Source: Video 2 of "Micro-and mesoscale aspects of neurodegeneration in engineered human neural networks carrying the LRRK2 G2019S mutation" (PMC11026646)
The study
The authors grow human iPSC-derived cortical neural networks, either homozygous for the Parkinson's-linked LRRK2 G2019S mutation or isogenic healthy controls, in microfluidic devices whose cell chambers are joined by narrow axon tunnels. They compare structure, mitochondria and activity at about 15 days, before and after kainic acid or sham (PBS) treatment.

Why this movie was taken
It is an example of the live series used to make kymographs of mitochondria in the tunnels. Single-channel greyscale confocal imaging at 37°C; the signal is TMRM, a dye taken up by active mitochondria with intact membrane potential. Four horizontal tunnels are in view, with dark device material between them. One image per second for 1 min (60 frames). No scale bar or clock; the analysis used 145-µm tunnel segments. Genotype is not labelled (possibly LRRK2 G2019S); it is probably a baseline recording, also not labelled.

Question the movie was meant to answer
Do the labelled mitochondria in the tunnels move, and if so how many, how fast and in which direction?

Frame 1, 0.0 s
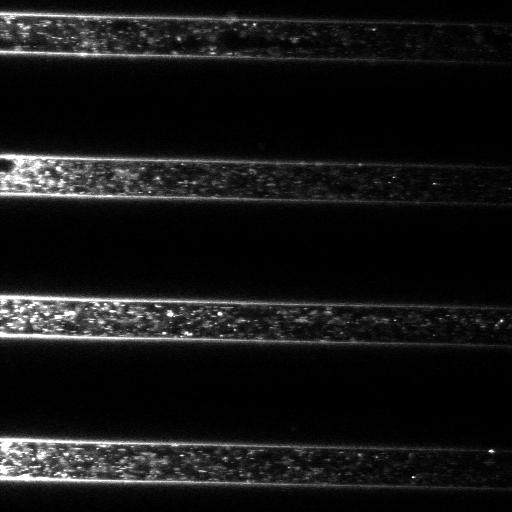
Human cortical neurons have filled these four tunnels with bundled axons that link the chambers, and polarised mitochondria are packed along them. TMRM is a cation that accumulates where the inner membrane holds a negative potential, so each speck or short rod is probably one charged mitochondrion or a few too close to resolve. Many are elongated along the tunnel, as expected of organelles confined in thin axons running parallel.

In neurons generally, kinesin carries mitochondria outward along microtubules and dynein carries them back, at roughly 0.1 to 1 µm/s with pauses, while many stay docked where ATP and calcium buffering are needed. LRRK2 G2019S, a kinase-activating mutation, has been reported elsewhere to disturb this traffic. The next minute tests how many of these mitochondria move, how fast and which way; direction may not equal anterograde or retrograde, since axons can enter from both ends.

At this moment the axons hold a dense, energised population in every tunnel. Signal falls from one end to the other, which could mean fewer mitochondria but also a tilted focus or uneven dye, especially as the walls dim too; their glow is probably adsorbed dye. A single frame cannot separate docked from travelling mitochondria.

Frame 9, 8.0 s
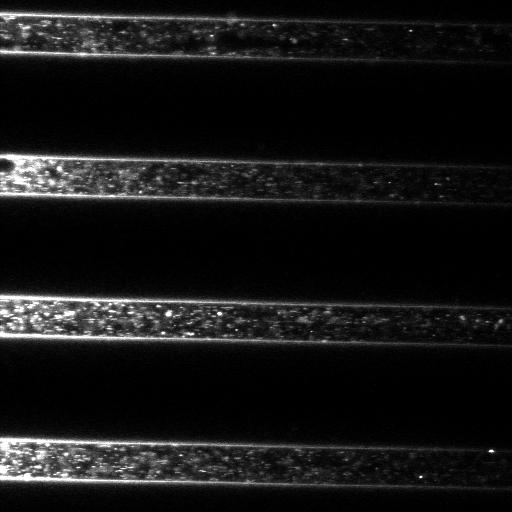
Motor proteins are probably hauling a minority of these charged mitochondria along the axons, in both directions, while most stay put, so the mobile and docked pools can now be told apart. In the first tunnel, one bright mitochondrion, or a tight group, holds its place for about 4 s, then travels roughly one tunnel width in the next 4 s; a neighbour advances about half that distance. In the second tunnel another covers about one and a half widths, slowing at 5 to 7 s as it draws level with a parked one. The fastest, in the fourth tunnel, covers over two widths between 2 and 6 s, while another there only creeps.

These runs head from the bright end toward the dim end. In the third tunnel, however, one mitochondrion travels steadily the other way by about four-fifths of a width, and a second by half a width. Opposite, stop-and-go travel beside stationary neighbours argues against diffusion or fluid flow and fits microtubule transport. Which motor drives which direction remains open without axon polarity. The crowded bright end shows mostly fixed mitochondria, including large clusters in the third tunnel, though movers are easier to follow where signal is sparse.

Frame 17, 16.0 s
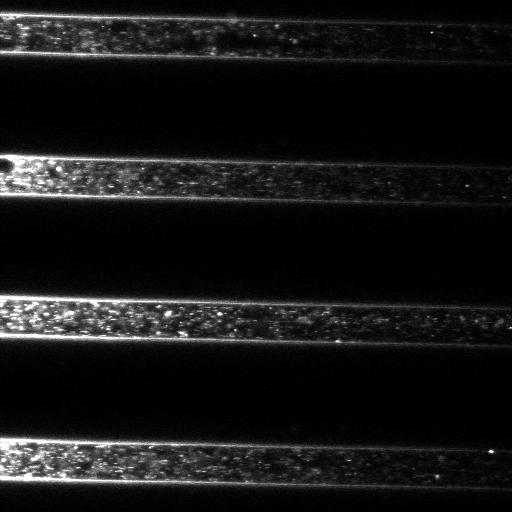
Each moving mitochondrion keeps its own schedule and direction, which suggests that transport is switched locally at the organelle and not by a signal shared across the axons. In the first tunnel, the far runner advances about half a tunnel width by 11 to 12 s, then stops for at least 4 s. Another behind it becomes a clear runner from about 12 s and covers most of a width by 16 s. In the second tunnel, the earlier runner leaves at the dim end by about 13 s; the mitochondrion parked beside its path starts slowly at about 10 s, advances in bursts and is fastest at the end. The fourth-tunnel one creeps steadily, and a mitochondrion along the third tunnel's wall also starts to move slowly.

All of these head toward the dim end, but in the third tunnel one continues the other way by about four-fifths of a width, slowing after 13 s. One of that tunnel's large clusters also shifts slightly back at 12 to 14 s. A bright mitochondrion appears at its dim edge by about 14 s, probably arriving from outside the field. The stops probably reflect motor detachment or docking on tethers such as syntaphilin. The halted mitochondrion still holds TMRM, so its pause needs no loss of membrane potential.

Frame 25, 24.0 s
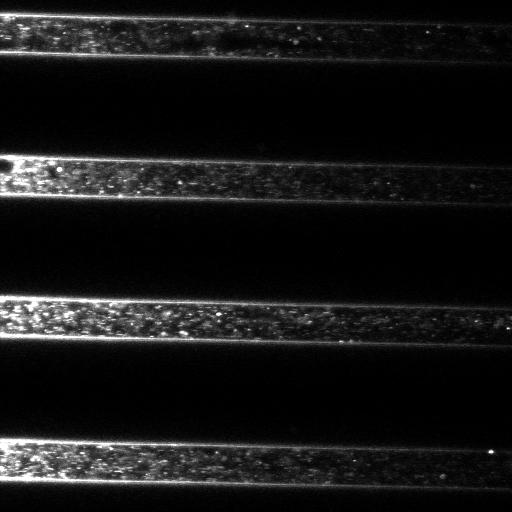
Mitochondrial transport in these axons is still switched on and off one organelle at a time, in either direction. In the first tunnel, a runner moves steadily until about 19 s, then speeds up, covering nearly two tunnel widths. It overtakes a neighbour that rests at first, then resumes more slowly for over half a width. A mitochondrion close to the overtaking point never moves, so the two are probably on separate tracks, perhaps in different axons. In the second tunnel, a far faster one threads the crowd and covers nearly three widths in these 8 s, all toward the dim end.

Others travel toward the bright end: one in the third tunnel by about two-thirds of a width, quickening after 21 s, and one along the fourth tunnel's wall by a similar distance from 18 s. Near the dim end of the first tunnel, the runner that halted earlier slips slightly back from about 20 s, too little to call a run. The second tunnel's late starter halts after 17 s and dims, like the fourth tunnel's creeper. Fine detail softens across that end while overall signal does not fall, so lost focus is likelier than depolarisation. The third tunnel's wall mitochondrion resolves into two, as the leading one edges onward: fission, or two overlapping organelles separating.

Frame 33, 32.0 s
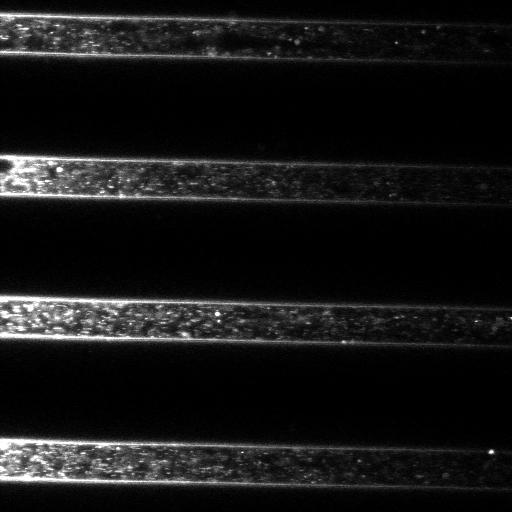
Motors are still carrying individual mitochondria, and one now appears to reverse. In the fourth tunnel, it runs about four-fifths of a tunnel width toward the dim end, pauses for about 1 s at 28 to 29 s, then returns along the same path by two-thirds of a width. A single organelle retracing its path suggests that opposing motors trade control of one cargo, though two organelles crossing cannot be excluded. In the second tunnel, a mitochondrion that has been still leaves its place at about 24 s and also heads for the bright end, by nearly half a width.

In the first tunnel, the lead runner covers about two widths toward the dim end, slowing at 27 to 28 s before a fast final run; another slows, then bursts forward and gains on a slower neighbour. All three pass a bright mitochondrion that stays put. If the field spans roughly the 145-µm segment analysed, the lead runner averages 2 to 3 µm/s, and the second tunnel's long-distance runner over 3 µm/s, fast for mitochondria, but the scale is unknown. In the third tunnel, a second spot appears beside a fixed bright mitochondrion from about 27 s, offset across the axons; entry into focus or a neighbouring axon's organelle is likelier than fission. The large clusters there blur or fade with little travel.

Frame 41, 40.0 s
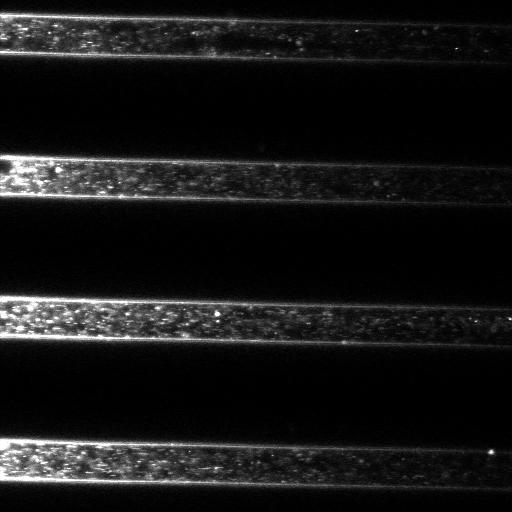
Motors now carry the lead runner in the first tunnel without the pauses of its earlier journey: it advances at a nearly even pace for 8 s, covering just over one and a half tunnel widths toward the dim end. That steadiness suggests its motors stay engaged on a clear stretch of microtubule, probably as a team that keeps hold when one lets go. With the earlier provisional scale, its average is about 2 µm/s. A follower draws level with the slower mitochondrion at about 34 s and cannot be told from it for some 4 s; one then moves off quickly. In the second tunnel, the long-distance runner covers nearly three widths.

Traffic toward the bright end is equally clear. In the fourth tunnel, the mitochondrion that turned back covers about one more width, and another follows the wall the same way by four-fifths of a width, while two others head for the dim end by roughly one and one and a half widths. Opposite traffic in one tunnel could mean kinesin and dynein in alike axons, or axons entering from both chambers. The third tunnel's paired spots keep their spacing, which favours separate organelles over ongoing fission.

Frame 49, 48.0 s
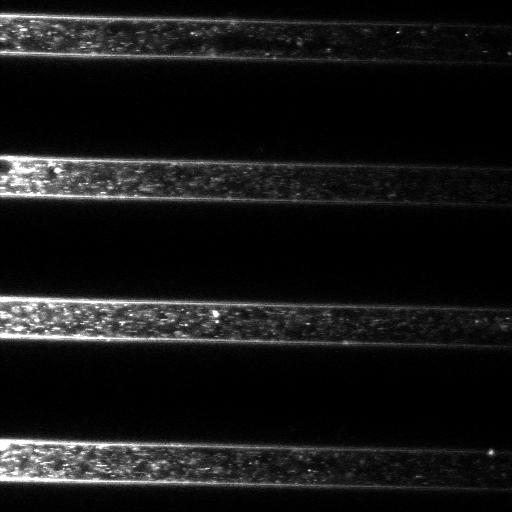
Two mitochondria in the first tunnel are still on motors but now change speed in opposite ways, so each organelle's own motors or track probably set its pace. The lead runner, so even before, stalls until about 41 s, then resumes and covers about one and a third tunnel widths to the edge of view. The second runner starts fastest and slows progressively, nearly stopping by 48 s after about one tunnel width. Gradual slowing with TMRM retained suggests fewer engaged motors, or drag in a crowded axon, more than loss of charge.

The fourth tunnel's small runner emerges from the crowd by 43 s and covers nearly one and a half tunnel widths by 48 s. The second tunnel's long-distance runner covers over two widths more before being lost near the dim end after 47 s, having crossed most of the field. These head toward the dim end, but in the fourth tunnel the mitochondrion that turned back goes on toward the bright end by about one width, and the one near the wall that was going the same way almost stalls. The third tunnel's pair stays docked, while its bright edge mitochondrion disappears after 45 s, leaving either the field or focus.

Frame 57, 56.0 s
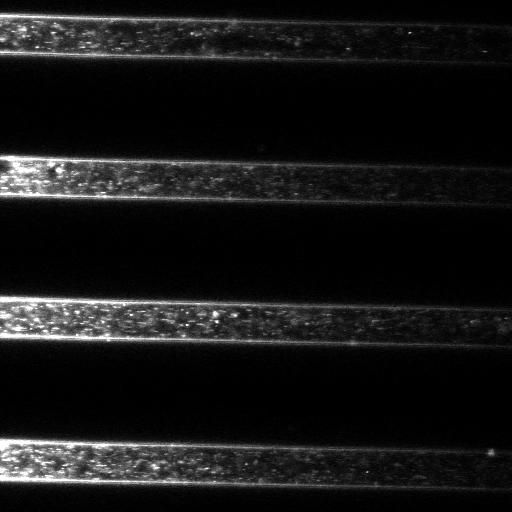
The axons keep the same mix of transport states, with each mitochondrion still following its own schedule. In the fourth tunnel, the small runner travels about one and a half tunnel widths further: fast at first, nearly stalled at 52 to 53 s, then moving again. So brief a stop suggests motors slipping or meeting an obstacle on the microtubule, rather than lasting docking. In the same tunnel two mitochondria travel the opposite way, one near the wall and one mid-tunnel, each by about half a width, so both directions remain in use. In the first tunnel, a mitochondrion that barely moves at first advances about half a width by 53 s, then halts, while another creeps a third of a width. The lead runner has left the field.

In the third tunnel, the pair stays anchored, but a bright spot separates from its upper member at 49 to 50 s and moves about half a width toward the dim end by 56 s. A diffuse mitochondrion had just drawn up to the pair, so one probably passed and moved on, though fission cannot be excluded. One along that tunnel's wall also creeps toward the dim end. Movers in both directions retain TMRM, so they remain polarised.

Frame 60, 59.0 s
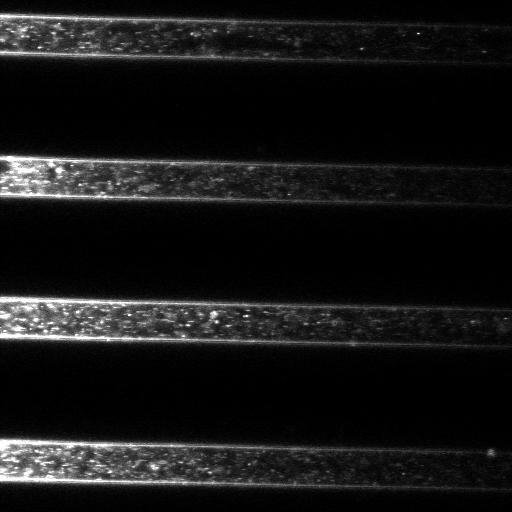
The movie closes with motors still carrying a small mobile pool past a large docked one. In the fourth tunnel, the small runner covers nearly one more tunnel width, dipping in speed around 57 to 58 s before recovering, without stopping, while the mitochondrion near that tunnel's wall continues toward the bright end by about a quarter of a width. Two mitochondria in the first tunnel advance toward the dim end by roughly a quarter and a third of a width, while one nearer that end stays put. In the third tunnel, the bright mitochondrion that left the anchored pair keeps moving away, which favours an organelle passing in a neighbouring axon over fission, though overlap leaves this uncertain.

Over the minute, traffic runs both ways. Slow movement is nearly balanced, but most fast runs head toward the dim end. That fits either one motor type being faster or more axons entering from one chamber; without known polarity these cannot be separated. Travelling and docked mitochondria both retain TMRM, so polarisation alone does not decide which ones move. Without a known genotype or control, this recording cannot show an LRRK2 effect.

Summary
Charged mitochondria supply the axons bundled in these tunnels with ATP and calcium buffering. TMRM marks a dense population throughout (0 s). Most stay nearly in place, probably docked, while motor proteins probably haul a small minority along microtubules, in both directions. By 8 s, runners in the first, second and fourth tunnels head toward the dim end, while in the third tunnel others travel toward the bright end. Each keeps its own schedule: one halts from about 12 s while another accelerates, and around 22 s one overtakes its neighbour. A second-tunnel runner crosses most of the field between about 15 and 47 s. At 28 to 29 s, one mitochondrion in the fourth tunnel pauses and turns back along its path. The first tunnel's lead runner travels almost evenly from 32 to 40 s, stalls briefly, then reaches the edge of view by 48 s. This argues for local control of motors and tethers, not flow. Movers and stayers alike keep their dye, so charge alone does not decide who travels.

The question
Partly answered. Some mitochondria do move, and they move both ways. I followed about a dozen toward the dim end and eight toward the bright end, but crowding prevents a count of the mobile fraction. Slow track segments are nearly balanced between directions, whereas fast ones favour the dim end by about five to one. Typical dim-directed runners cover one to two tunnel widths in 8 s and the second-tunnel one nearly three; bright-directed ones mostly cover half to one. If the field spans about 145 µm, a tunnel is about 10 µm wide, a commonly used width [PMC5426613]. Dim-directed runs would then reach about 1.4 to 3.5 µm/s, and one brief fourth-tunnel run about 6 µm/s; most bright-directed runs stay near or below 1 µm/s. The scale is unconfirmed. Without axon polarity neither direction can be called anterograde or retrograde, and without a known genotype or control this shows no LRRK2 effect.

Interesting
First, the fourth tunnel's reversal: a mitochondrion advances until 28 s, rests about a second and retraces its route to the bright end by about 49 s. It could be a switch between kinesin and dynein on one cargo, or two organelles meeting. I am fairly sure of one organelle up to about 35 s, less so afterwards in the crowd. Sparse photoconversion of single mitochondria, with EB3 comets for polarity, would settle it.

Second, the directions differ in speed, and the fastest runs exceed the 0.1 to 1.4 µm/s averages published for axonal mitochondria [PMC4865487]. Some fast, compact spots may be other dye-loaded cargo such as lysosomes, or the scale may be wrong. Confidence is high for two-way traffic, moderate for the speed difference, low for identity. A mitochondrial matrix protein with LAMP1 would identify the cargo.

Third, docked mitochondria are not perfectly fixed. The third tunnel's bright one slips about one-seventh of a tunnel width toward the bright end, and one in the first tunnel slips slightly too, while a bright spot on the fourth tunnel's wall holds position, which argues against stage drift. The axon itself may be shifting under tension, or motors may be pulling slowly. An axonal membrane label would separate these.

